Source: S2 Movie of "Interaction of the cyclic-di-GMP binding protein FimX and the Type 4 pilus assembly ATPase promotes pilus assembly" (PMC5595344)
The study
The authors ask what FimX, a cyclic-di-GMP binding protein needed for type IV pilus assembly, does in Pseudomonas aeruginosa. Type IV pili are surface filaments that extend and retract, letting the rod-shaped bacteria crawl over surfaces (twitching motility).

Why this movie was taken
It is one of several live recordings of where FimX sits in cells that may move, pause or lie close to other cells. The bacteria are strain PA103 lacking its own fimX gene and carrying a plasmid that makes FimX fused to the red fluorescent protein tdimer2, so red signal reports FimX. There is a single fluorescence panel on a dark background; cell outlines are not separately labelled. Cells lie between an agar-type pad and a glass-bottomed dish and were filmed by spinning disc confocal microscopy with a 60x objective, one frame about every 20 s. The printed clock runs from 0 to about 16 min. No scale bar is visible in the frames supplied.

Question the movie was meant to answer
Where is FimX within individual cells over time, and how does its position relate to whether and how each cell and its neighbours move?

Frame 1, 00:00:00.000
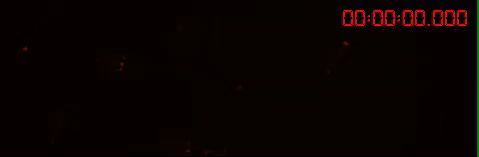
Pseudomonas aeruginosa crawls by twitching: motor ATPases at the cell poles power extension of type IV pili, the filaments attach to the surface or to neighbours, and retraction hauls the rod-shaped cell toward the attachment point. A pole with working pili can therefore act as the front, and switching the active pole can reverse the cell. FimX binds cyclic-di-GMP and is needed for pilus assembly. Earlier work places it mainly at one pole, often the leading one, so it probably helps determine where pili are built. Here the tagged copy is the cell's only FimX, and the test is whether its position tracks movement, pausing and contact with other cells.

At the start, FimX is concentrated in compact foci, with little signal along the cell bodies. One elongated cell has a strong focus at one end and a much weaker signal at the other, an asymmetry consistent with one favoured pole. Elsewhere, several foci lie almost side by side, probably the aligned poles of neighbouring cells in a small group, although without outlines I cannot assign each focus to a cell. Other foci are isolated. A single frame cannot show which cells are moving, so whether the FimX-rich ends are leading poles remains open.

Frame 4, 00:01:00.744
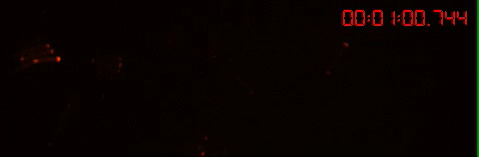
Twitching cells now carry FimX at the front. A small group enters from the edge of the field, and in the last 20 s its brightest cell advances by nearly a cell length. That cell's strong FimX focus stays at the leading pole, with a weaker one at the rear. Neighbouring foci advance alongside, so these cells probably travel as a raft, pulled by pili from their forward poles. This supports FimX marking the active pole, although the pili are not visible, and cells bound to neighbours could also be carried passively. The brightening as the group arrives may partly reflect cells coming into focus.

A pair of foci near the lower edge also shifts steadily but more slowly. By contrast, the elongated cell barely moves: it keeps FimX at its stronger pole, while the other settles at about a third of that signal. Its slight gain need not be FimX arriving, because the first frames are coarsely encoded and faint signal is lost in them. The nearby aligned group also makes little net progress, so a polar FimX focus alone does not guarantee movement.

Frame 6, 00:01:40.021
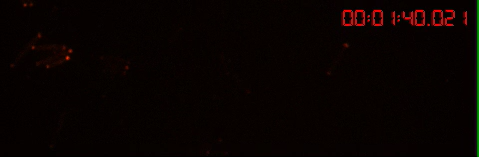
The raft is pausing, realigning and then advancing again, with FimX staying at its front. The brightest cell's leading focus hardly moves over the first 20 s while its rear pole swings sideways. The cell then moves forward by roughly a third of its length. It probably pivoted about an attached front end before pilus retraction pulled it on, although pushing by neighbours could also turn it. Several cells now line up with their stronger FimX foci along the advancing edge and weaker ones behind. This strengthens the link between FimX and the leading pole, and shows that the focus persists through a brief stall.

Behind them, a cell with FimX at both ends lies at an angle to the raft and is not keeping up, perhaps because its two poles pull against each other. The smaller group ahead, which I called nearly stationary, is creeping forward with FimX mostly at its front. The elongated cell stays put, its two unequal foci unchanged.

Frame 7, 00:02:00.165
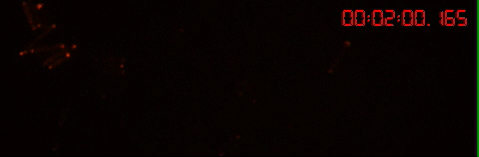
More twitching cells are converging on the raft just as its front stalls again. Two side-by-side cells, previously seen only as paired foci at the edge of the field, have moved nearly a cell length toward it in 20 s. Their faint bodies now trail behind, and FimX at their front ends is no stronger than at the one rear end that can be seen, so they can travel without a clearly dominant front pole. They may be hauling on raft members through pilus contacts, pulling on the surface, or being pushed by cells out of view. A much stronger FimX focus arrives behind them at the edge of the field.

The raft's brightest cell barely moves but keeps its strong front focus, so a stall does not require FimX to leave the pole. The angled cell that I thought might be held by opposed poles now appears to slide along its own axis away from the raft's rear, so any such balance was brief; foci are crowded here, making this assignment tentative. The lower pair continues to advance, while the group ahead slips back slightly and the elongated cell stays put.

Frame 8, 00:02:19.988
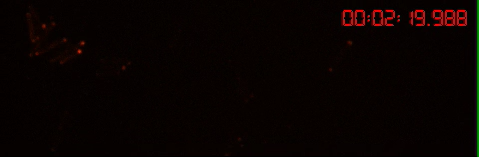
The raft's stall is over: its brightest cell has moved forward by about half its length in 20 s, keeping its strong FimX focus at the front. Its front and rear foci shift by similar amounts, so the whole rod translates rather than pivoting. The neighbour beside it advances too, with its FimX-rich end nearly level. FimX stayed at this front pole throughout the pause, so renewed movement probably needed a fresh round of pilus attachment and retraction rather than FimX relocating. A push from cells behind is also possible.

The two side-by-side cells keep closing on the raft, and their leading ends now reach its rear. Another FimX focus follows from the edge of the field, probably the one that lagged behind them, although 20 s gaps make its identity uncertain. The group ahead regains its lost ground, now with two distinct forward foci, while the elongated cell again makes little progress despite FimX at both poles.

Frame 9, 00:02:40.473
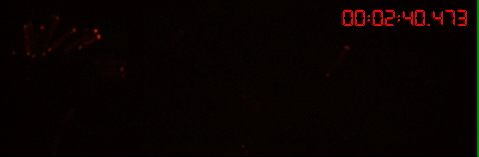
The raft makes its fastest run since its stall: the two front cells advance by about a full cell length in 20 s. The lead cell's FimX-rich pole and dimmer rear pole move by nearly the same amount, mostly along the cell's axis, so it translates with the same pole in front. Its neighbour's front focus is now level and similarly bright, so neither cell is clearly the sole leader. Both probably pull from their forward poles, with side contact keeping them aligned, although a push from behind remains possible.

Behind them, the crowded cells spread into a fan, several showing FimX at both ends. The leaders may be pulling away from followers that are less well aligned, but I cannot reliably match these cells between frames.

The group ahead shifts backward and reorients. The elongated cell slips about a fifth of its length toward its FimX-poorer end, opposite to what a pull from the stronger pole would predict; so small a move could reflect weak pili at the other pole, passive sliding or drift.

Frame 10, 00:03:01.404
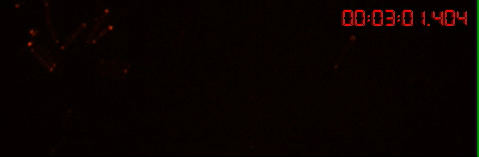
The raft is breaking apart as its members head in different directions. Its two leaders keep advancing with strong FimX at their front poles. One moves about two-thirds of a cell length, with both poles shifting together, but the gap between the two front foci has more than doubled. Side contact evidently no longer keeps them aligned, probably because each is pulling on its own pilus attachments. A longer cell follows more slowly, carrying FimX at both poles.

Behind them, the crowded followers have swung round. Two nearly parallel cells now lie with bright FimX foci against the ends that face away from the leaders and weaker foci at their other ends. The cells may have pivoted or been dragged round as contacts broke. In this crowd the bright foci could equally be the poles of separate cells touching the pair, so I cannot call this a FimX pole switch.

The elongated cell finally moves clearly, by about a third of its length toward its FimX-richer pole. This reverses its earlier slip, which now looks less like sustained pulling by the weaker pole. The group ahead reorients, its FimX focus at the forward end of faint bodies, with little net progress.

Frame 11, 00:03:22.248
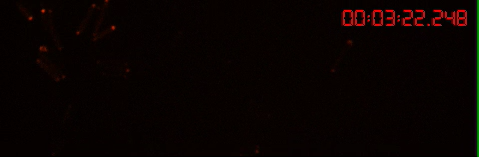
The former raft is now behaving as separate cells, and FimX position predicts movement less cleanly. One leader stalls with its strong FimX focus still at the front, while the other advances to the field's edge. The longer follower, with FimX at both poles, slides along its axis by about two-thirds of its length and draws beside that second leader. FimX at the rear evidently does not prevent forward travel; perhaps only the front pole is pulling, or contact with the leader helps.

Behind them, the two nearly parallel cells shift by about half their length, away from the bright FimX at their rear. That bright focus now stands slightly clear of them, and their own ends carry similar, modest foci, so it probably belongs to another cell. The pair may be pulling from ordinary FimX-marked front poles, or being pushed from behind. A newcomer fits the earlier pattern: it enters the field with FimX at its front and a faint body trailing.

The elongated cell slips about a seventh of its length toward its FimX-poorer pole, without switching its brighter pole. The group ahead barely moves, arguing against uniform drift. A FimX focus also appears at the lower edge, probably another arriving cell.

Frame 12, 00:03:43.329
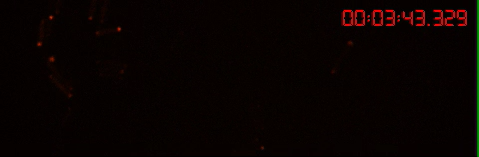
The stalled leader is pivoting rather than running: its FimX-bright front advances by only about a quarter of a cell length while its dimmer rear swings round, ending up beside the cells leaving the field. A pilus attachment at the bright pole could be reorienting it, but contact with the departing follower could also turn it. That longer follower keeps sliding along its axis, by roughly half its length, with a FimX focus still at its rear, so rear FimX again does not stop forward travel.

The crowded cells behind move away from the leaders. A bright FimX focus and the pair of neighbouring rods shift together by roughly half to three-quarters of a cell length, partly sideways, which suggests they are bound to or dragging one another. Nearby, equally bright FimX foci mark the opposite ends of what could be one rod or two overlapping rods pointing opposite ways; I cannot match either securely to the newcomer.

The group ahead slips back slightly and the elongated cell stays put, its unequal poles unchanged. The lower-edge focus shifts only a little.

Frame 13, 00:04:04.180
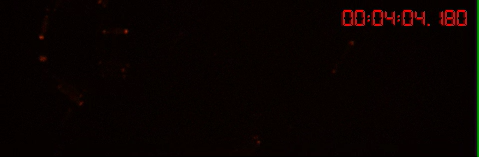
The crowd is pulling apart. A pair of side-by-side rods slides about half a cell length along their shared axis, with their clearest FimX focus at the front, as expected if pili pull from that pole. The bright FimX focus that had been shifting with them moves sideways, roughly doubling its distance from them, so any binding I suggested last time was brief.

The former leader has finished pivoting and runs again. Both its poles advance by about a third of its length, and its stronger FimX focus never left the front, so pole identity survived the stall and the turn. The long follower has almost left the field, with FimX still at its rear.

Where bright foci had marked two opposite ends, one rod is now clear. It keeps a strong FimX focus at one end and has slid about a third of its length away from it, toward an end with little FimX. It may have been pushed or carried, or pulled by a FimX-poor pole. The other bright focus is gone, so it either belonged to a second cell that moved off or faded at that pole.

FimX foci at the lower edge edge inward, now apparently as a close pair, while the elongated cell and the group ahead barely move.

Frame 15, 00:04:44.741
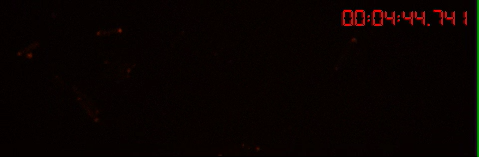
The former leader reverses. It first moves toward its FimX-rich pole by about a third of its length, then backs up by more than half. Over these steps the rear focus rises from just over a third to about half of the front's signal, mainly because the front dims, but the original front stays clearly brighter. Some FimX may be leaving that pole, although bleaching or defocus could also contribute. Either way, the cell backs toward the pole with less FimX, by lost pilus grip or by pulling from that end.

Behind it, a rod travels more than its own length toward its FimX-bright pole and ends beside the isolated focus, so two cells that had been apart may now touch. The side-by-side pair keeps running with FimX at its front; one rod gets ahead before its neighbour draws nearly level.

The elongated cell moves about a third of its length toward its brighter pole, then slips most of the way back without an obvious polarity switch. Reversal therefore need not involve a visible FimX swap. The lower-edge foci separate as another appears, while the group ahead hardly moves.

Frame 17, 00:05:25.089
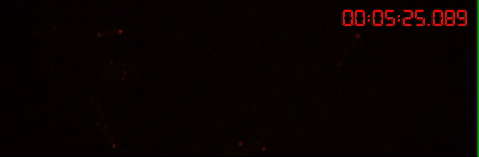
The former leader advances and retreats without a FimX switch. It moves about a third of its length toward its FimX-richer pole, then slips back almost to its starting point. Its rear focus stays at roughly half the front's signal throughout, higher than when it was running but never dominant. Retreat may reflect lost pilus grip or pulling from the FimX-poorer pole.

The side-by-side pair keeps running and speeds up slightly, covering roughly half and then two-thirds of a cell length with its strong FimX focus in front. The rods no longer look level; a faint one seems to trail, perhaps as side contact fails.

The two cells that met behind the leader are gone within 20 s, having left the field or the focal plane, so their contact cannot be followed. The group ahead rearranges, two foci drawing closer. A newcomer at the lower edge probably approaches the FimX focus ahead of it, while another focus fades. The elongated cell creeps slightly toward its brighter pole.

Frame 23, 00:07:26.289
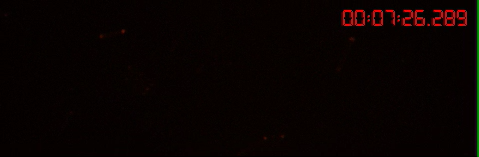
The group ahead, long almost stationary, is now moving. Despite one brief backward step, it advances by more than a cell length, with its clearest FimX focus at the forward end and faint bodies trailing. The foci dim as it goes, so either little polar FimX is enough or the cells are leaving focus.

The lower-edge FimX foci also move inward by about a cell length. Their spacing narrows and widens, so they probably mark neighbouring cells taking separate pilus pulls rather than two poles of one cell. The side-by-side pair runs out across the lower edge with FimX still in front.

The former leader repeats its advance of about a third of its length, slips back within 20 s, then holds. While it sits there its FimX becomes more evenly shared: the rear focus reaches about two-thirds of the front's signal, compared with about a third when it was running, though the same pole stays brighter. Two poles with more similar FimX could pull against each other and hold the cell, or stalling could itself let FimX even out. The elongated cell shuttles by about a fifth of its length without switching. A newcomer swings and shuttles near the opposite edge before fading from view.

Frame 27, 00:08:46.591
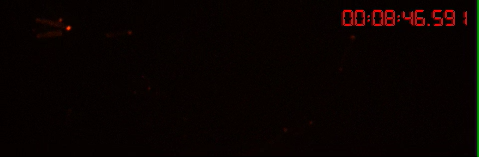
Another group of twitching cells arrives with FimX at its front. The brightest newcomer's strong polar focus leads its trailing body into the field, then advances by roughly a third, a sixth and nearly half of a cell length per 20 s, like intermittent pilus pulls. A second cell joins from the side, bringing its own FimX-marked end almost level, and the rods finish fanned out behind closely spaced fronts. Pili may be drawing them together, although ordinary collision would look similar.

The two lower FimX foci show independent pulling most clearly: one advances steadily while the other waits about a minute, then jumps in a single interval. This supports separate cells.

The former leader stops shuttling and creeps forward, about a quarter of its length in all, toward its FimX-rich pole. Its rear focus peaks near 70% of the front's signal and then falls to about half, so the cell may be repolarising as it starts to advance. The elongated cell instead gains, slips and regains about a fifth of its length with its poles still unequal, so it makes no net progress. The group ahead advances, then slips back, so its earlier run was not sustained.

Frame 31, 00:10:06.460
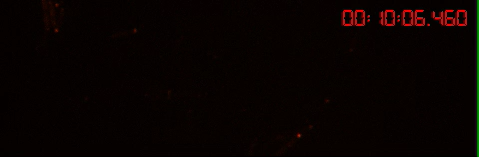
The former leader redistributes FimX to its front while still almost in place. Within 20 s its rear focus falls from about half to under a fifth of the front's signal, while the front brightens by some 40%; the rear then stays faint as the cell pivots and inches forward. FimX probably moves to, or is rebuilt at, one pole. The elongated cell's rear also dims then, so a focus shift may contribute, but defocus alone would not brighten the front.

The newcomer group cannot hold its course. Its brightest cell advances by about half its length with FimX in front, slips back within 20 s, and then the whole fan swings through roughly a right angle. Its bodies end running off the field's edge, so the strong focus has probably passed out of view rather than dispersed. Other FimX foci now mark both ends of the crowded rods, but I cannot tell whether a pole switched.

At the lower edge, a probable third cell arrives and runs about a cell length in 20 s toward its FimX-bright end. It closes on two foci that keep separate rhythms.

The dim group ahead advances over half a cell length. The elongated cell moves nearly half its length toward its brighter pole, which disappears behind the printed clock, leaving its rear focus visible.

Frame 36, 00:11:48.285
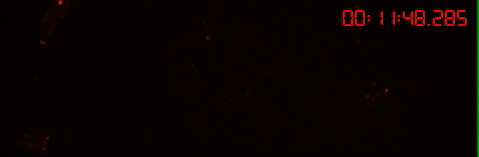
The former leader finally makes a sustained run, covering more than three of its own lengths in about 100 s toward the pole where its FimX is now concentrated. Its rear signal stays only about a tenth to a third of the front's, unlike the half to two-thirds seen during its long stall. This fits pilus assembly biased to one pole, though which came first, polarity or grip, is not shown. It peaks at over a cell length per 20 s and slows as a faint rod with no obvious focus comes near.

The lower-edge runner catches its neighbours and then slows, so contact may be limiting its twitching. Its strong front FimX focus covers nearly a cell length in the first 20 s and about three-quarters in the next, then only about a third to two-fifths per interval alongside the other two fronts. FimX never leaves that pole, so the braking probably reflects linked cells pulling on different pilus attachments; lost grip would look similar.

The dim group also advances steadily, with FimX still faint. A rod leaves the swinging fan, then one focus returns to it. The fan's brightest FimX pole vanishes and reappears at the field's edge, so it is moving in and out of view. The elongated cell slips back and recovers. New cells, three of them close together, enter at the lower edge with FimX at their fronts.

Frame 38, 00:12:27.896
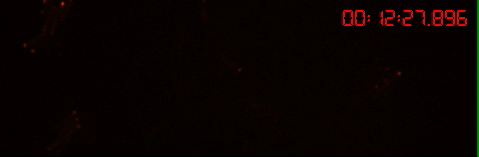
The three cells that have just entered at the lower edge run together as a raft, each with FimX at its front. Their fronts advance about half a cell length in each 20 s while turning together through a large angle. Their bodies, fanned out at first, end side by side with FimX foci nearly level at the front and one visible behind. Probably each cell pulls on its own pili while side contact steers and aligns them, so contact need not slow a group.

The isolated runner, probably still the former leader, speeds up again to about its own length per 20 s, with FimX at its front and its faint body trailing. A faint rod lay against it at the start, so I cannot be certain that the focus stayed with the same cell. It has no obvious close partner by the end, so sustained movement probably does not require a push.

In the earlier lower-edge group, now well inside the field, the brightest pole first shifts sideways, then advances, like a pivot followed by a pull. The swinging fan stays disordered: its strongest focus only jitters, while two foci at the far end swing out and separate. FimX at both ends may reflect opposed cells or bipolar rods, which I cannot distinguish.

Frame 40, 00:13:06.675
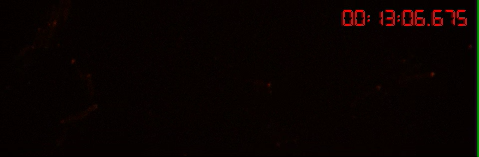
The lower raft breaks apart, showing that its cells pull separately. Its three FimX-led fronts first advance together by over a third of a cell length. In the next 20 s, one front runs just over a cell length and another nearly as far, its faint body trailing. The third advances much less and keeps FimX at both ends, its front focus still the stronger. Side contact probably steered the raft only until pilus pulls on different attachments overcame it; the slow cell may have lost grip or have opposed poles.

The isolated runner still moves with FimX in front, slowing from about nine-tenths to six-tenths of a cell length per interval.

In the group on the far side, two foci briefly look like the ends of one rod, but the brighter runs forward with its own trailing body while the other slips back, so they mark separate cells. Such alignments could mimic bipolar FimX in the fan, where the strongest focus first jitters, then moves and dims. Crowding leaves a pole switch there unresolved.

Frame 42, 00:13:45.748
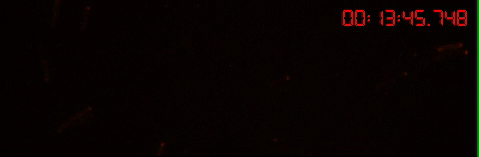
Two cells heading in opposite directions draw close and slide past each other, which fits each pulling on its own pilus attachments. In the opposite group, the FimX-led runner advances by about a third of its length, then speeds up to most of a cell length, its faint body still trailing. A newcomer enters FimX-first against it, and by the end they lie almost side by side. The newcomer now also has FimX at its rear pole, where little was clear before. FimX may be building up there after contact, but that pole has only just come into view and may have had it already. The cell that had slipped back behind the runner now advances with FimX in front.

The crowded fan has largely dispersed. One FimX-led cell, probably from the broken raft, runs over a cell length away, while a rod left behind has its clearer FimX focus facing the other way. The raft's stalled cell slips back slightly, then holds. The isolated runner keeps slowing with FimX in front, and another cell arrives FimX-first at the lower edge.

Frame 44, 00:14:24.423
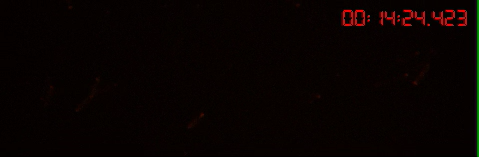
After passing its neighbour, the cell that came the other way turns and runs on, so whatever contact they made did not hold it. It swings through about 45 degrees while moving most of a cell length, its FimX signal dimmer and almost even at both ends, then advances another full length with the front focus clear again and the rear faint. The rear FimX I thought might be building up after contact was therefore short-lived, or a focus effect. It stops beside a FimX focus that has barely moved.

The lower-edge arrival makes a clear, fast solo run: over a cell length per 20 s, FimX-bright pole first. Its whole body is now in view, and the rear end carries some 60-70% of the front's signal, so this cell is less polarised than it first looked yet keeps going. Self-powered pilus pulling probably suffices here. The isolated runner also picks up again, to nine-tenths and then three-quarters of a cell length per interval, with its focus in front.

Elsewhere, the long bundle creeps, then shifts about half its length and splays into separate rods. Nearby, a faint body lies on the opposite side of a nearly fixed FimX focus, perhaps after pivoting around that pole, though it could be another cell.

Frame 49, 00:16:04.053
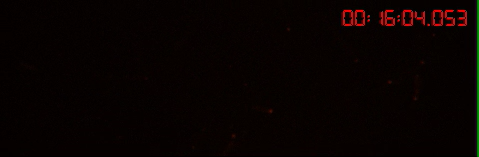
The fast, isolated cell turns sharply and then leads with a strong FimX pole, making it the best candidate yet for a polarity switch. It runs most of a cell length with its original front ahead, but its rear already has about three-quarters of the front's FimX. Twenty seconds later it lies at a new angle with two nearly equal foci, and it continues that way at a falling pace while the front focus becomes dominant and the rear one fades. FimX was therefore evening out before the turn and became polarised only afterwards. Its old rear pole may have taken over, gaining FimX and pili, but it could have turned with the same pole ahead; the 20 s gap hides which.

Other cells keep their front focus through speed changes. The isolated runner, probably the former leader, approaches the group on the far side, slows to about a third of a cell length, picks up to half, then jumps more than a full length, like pilus grip being lost and regained. The cell that had stopped there advances, holds, advances again and slips back without a visible swap. The nearby foci creep away from it, arguing against firm attachment. A FimX-led rod from the splayed bundle turns, accelerates and disappears, while another arrives FimX-first at the lower edge.

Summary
*P. aeruginosa* twitches by extending type IV pili from a pole, attaching them and retracting. FimX, needed for pilus assembly, sat mainly in polar foci throughout. From about 1:00 a raft entered with FimX at its forward poles, stalled near 2:00, ran by 2:40 and broke up from 3:00 as its leaders diverged. One leader then shuttled in place from 4:44 to about 8:00, its rear FimX rising from about a third to two-thirds of the front's. By 9:07 the rear focus had faded and the front brightened, and from 10:06 the cell ran more than three lengths, probably continuing to the end with FimX in front. A second group arrived FimX-first by 8:46, then swung round by 10:06. One lower-edge group gathered by 11:48; a separate trio entered there, turned together by 12:28 and split by 13:07. A solo cell ran over a cell length per 20 s by 14:24, then turned sharply with two nearly equal foci before one dominated, by 16:04. Probably each cell pulls on its own pili, while contacts align, steer or drag it; pili themselves were never visible.

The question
The movie answers partly. FimX is mostly polar, in one dominant focus or two unequal ones, and in clearly running cells the brighter focus usually leads (1:00, 2:40, 10:06–11:48, 12:28), as reported for this species (PMC12533971). In the best-followed cell, FimX was more evenly shared during the long stall and strongly one-sided before and during the later run. Position alone does not predict movement: FimX-rich fronts stall (2:00), the elongated cell barely moves for minutes, rear FimX accompanies forward travel (3:22–4:04, 14:24), and cells slip back without a visible swap (4:44–7:26). Neighbours align, then separate or pass (12:28–13:46), and isolated cells also run, so contact is not required. A polarity switch is possible at 16:04 but unproven. Missing outlines, defocus, bleaching and 20 s gaps limit identities, and without a comparison strain causation is untested.

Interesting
The former leader's FimX evened out while it shuttled (4:44–8:00), then concentrated at the front before its sustained run (9:07–11:48). Two opposed poles could hold a cell until one wins, or stalling could itself let FimX spread. I am fairly confident of the change in ratio, less of its cause, because a focus shift may add to it. Labelled pilin imaged with FimX at one frame per second, with a retraction-motor (*pilT*) mutant as a control, would show whether pili or FimX change first, and why cells slip back without a swap.

The fast cell's sharp turn, with foci already evening out beforehand and one dominating afterwards (14:24–16:04), could be FimX moving between poles to build a new front. Confidence in a switch is low, because the same pole may have stayed ahead. Faster imaging with an outline label and a fixed pole marker would settle which pole led.

The trio turned together with FimX-rich fronts nearly level, then split (12:28–13:07), suggesting side contact aligns cells until separate pulls overcome it. I am moderately confident of the coordination, less of its mechanism. Mixing wild-type cells with differently labelled pilus-deficient cells would show whether passive members are carried and whether alignment needs pili.

